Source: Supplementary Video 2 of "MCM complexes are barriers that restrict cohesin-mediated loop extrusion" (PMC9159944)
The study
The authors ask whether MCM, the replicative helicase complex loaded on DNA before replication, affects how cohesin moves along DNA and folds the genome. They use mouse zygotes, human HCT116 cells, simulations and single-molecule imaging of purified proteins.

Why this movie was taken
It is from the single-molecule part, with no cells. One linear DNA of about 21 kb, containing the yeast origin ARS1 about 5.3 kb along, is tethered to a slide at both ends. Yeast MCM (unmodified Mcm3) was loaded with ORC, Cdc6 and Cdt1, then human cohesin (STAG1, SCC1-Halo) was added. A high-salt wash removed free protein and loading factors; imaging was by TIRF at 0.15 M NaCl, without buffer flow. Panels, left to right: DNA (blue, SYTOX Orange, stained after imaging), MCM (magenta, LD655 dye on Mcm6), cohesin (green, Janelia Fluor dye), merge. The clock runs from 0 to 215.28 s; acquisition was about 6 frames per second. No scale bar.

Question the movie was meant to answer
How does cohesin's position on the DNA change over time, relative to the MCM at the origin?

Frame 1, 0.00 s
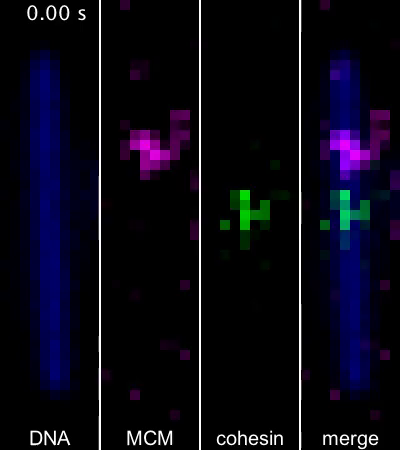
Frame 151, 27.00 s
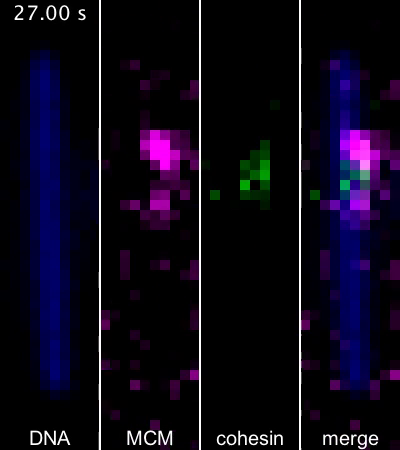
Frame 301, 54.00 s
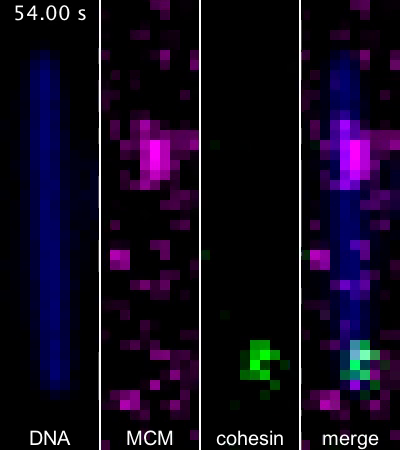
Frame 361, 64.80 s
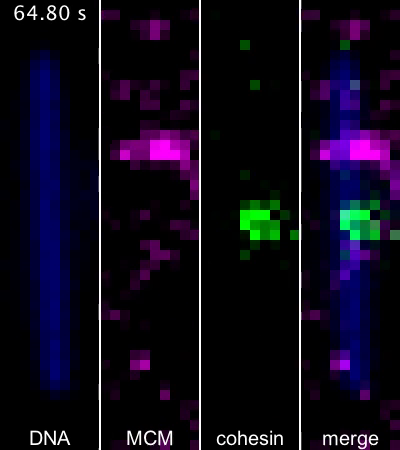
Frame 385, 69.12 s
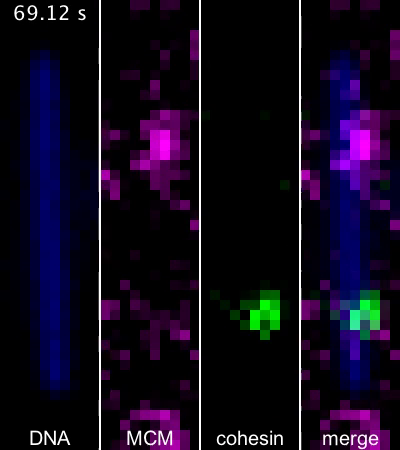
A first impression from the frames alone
Cohesin reaches MCM about 25 times and is never seen on the short arm. Seen: cohesin roams the whole long arm, repeatedly overlaps MCM (e.g. 67.68, 86.04, 118.08, 141.48 s) and always reappears on the side it came from. Known: a ring sliding freely on all 21 kb should spend about a quarter of its time on the short arm. Inference: loaded, unfired MCM is a barrier to passive sliding. By the rule of three, zero visible crossings in about 25 visits bounds passage at roughly 12% per visit, or more loosely because visits cluster. The inner edge of cohesin's range lies at MCM's centre within a few hundred bp, so the origin complex itself is the likely limit. This is the central result, but it comes from one DNA.

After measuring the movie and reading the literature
Cohesin never slides past MCM on this DNA
A ring-shaped cohesin sliding on one DNA made about 36 visits to the parked MCM helicase in three and a half minutes and turned back every time, which is the result this movie was published to show.

A cohesin ring that encloses DNA and drifts at random should wander over the whole molecule unless something stands in its way. On this 21 kb DNA the obstacle is MCM, the helicase parked at the origin about a quarter of the way along.

The first reader's observation holds. In 600 of 600 decoded frames cohesin is on the long arm, and the summed light on the short arm is at background. It came within 1.5 kb of MCM in 69 frames, grouped into 36 visits, and none ended on the other side. Other thresholds give 14 to 36 visits, so 'about 25' is fair. The inner edge of its range lies 0.06-0.27 kb from the MCM centre, though alignment between the two channels is unchecked. Blindness on the short arm is ruled out by Video 3, where the same tracker finds cohesin there in hundreds of frames.

The interpretation, that MCM is a barrier to passive sliding, is supported, but it must not be widened to an impermeable one. Of the three other movies with MCM, one is fully confined (0 of 56 visits) and two, chosen by the authors to show bypass, cross in 11 of 74 and 12 of 47 visits. Without MCM, cohesin crosses the expected origin in 24 of 40 and 62 of 67 visits. Simulated free walks at the measured diffusion rate always reached the short arm, and walks against a wall gave encounter and visit numbers like the real ones. A hidden crossing between frames is rare.

What one DNA can say about leakage is limited. A wall crossed in about 10% of visits would look perfect in 7.5% of runs, one crossed in 16% in 1%, close to the reader's rough bound of 12%. What is seen is turning back at the MCM position; that MCM itself, not an unlabelled companion such as ORC, does the blocking is inferred from the washes and controls, and the mechanism is untested here.

None of this is new. The movie's legend calls MCM an efficient barrier and its kymograph is Fig. 4b. Fig. 4d shows passage falling from about 0.37 to 0.09 over thousands of encounters, and 67 of 162 molecules never passed. Extended Data Figs. 9 and 10 give the controls. Related blocks by large obstacles and CTCF are published. The finding is true and is the headline of this experiment, so its interest as a discovery is low.

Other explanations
1. Chance in a free walk: 0 of 400 simulated runs; under 1%. 2. Crossings and returns hidden between decoded frames: about 1% of runs or fewer; about 1%. 3. Cohesin invisible on the short arm: Video 3 shows it there at similar rows; under 1%. 4. DNA sequence or a defect near the origin: Video 1 crosses the expected origin in 24 of 40 visits and the authors report similar passage at other DNA regions; a defect of this one molecule cannot be tested, about 1%. 5. Residual ORC or another unlabelled factor: the high-salt wash argues against it and Video 5 in 0.5 M NaCl is still confined, but no movie labels ORC; about 3%.

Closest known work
PMC9159944 (source paper, opened): the same molecule, measurement and conclusion with population statistics. Nearest other: PMC5167347 (opened at matching passages): diffusing human cohesin passes TetR, EcoRI and nucleosomes, but 0 of 30 passed quantum-dot EcoRI, and CTCF constrains it; same assay type, different obstacle. PMC10132984 (opened at matching passages): CTCF blocks diffusing cohesin. PMC7615807 (abstract only): moving replisomes push cohesin; an active helicase, not a parked one. Nothing is left as new in the finding.

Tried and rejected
Against an absolute barrier: 2 of 3 other MCM movies cross. Free walk and hidden crossings: simulated and rejected. Sticking at MCM: none found. MCM dye loss: after 190 s MCM is dim and cohesin comes near in 10 frames without crossing, too few to separate bleaching from loss of MCM. In Video 3 after the MCM signal ends, cohesin changes side four times but only 4.7% of frames are on the short arm, less than a free walk's 22%; so loss of signal does not prove loss of the barrier. Simulation weakness: a perfect wall placed exactly at the MCM centre gives false passes from localisation noise (0.086 at 0.35 kb noise; 0.036 at 0.15 kb), while the real track has none, so I use side changes per visit for the bound. Correction: the Video 5 scale in a check was spoiled by clock text (56 encounters); with a DNA end set by hand it is 83 encounters, 0 passes.

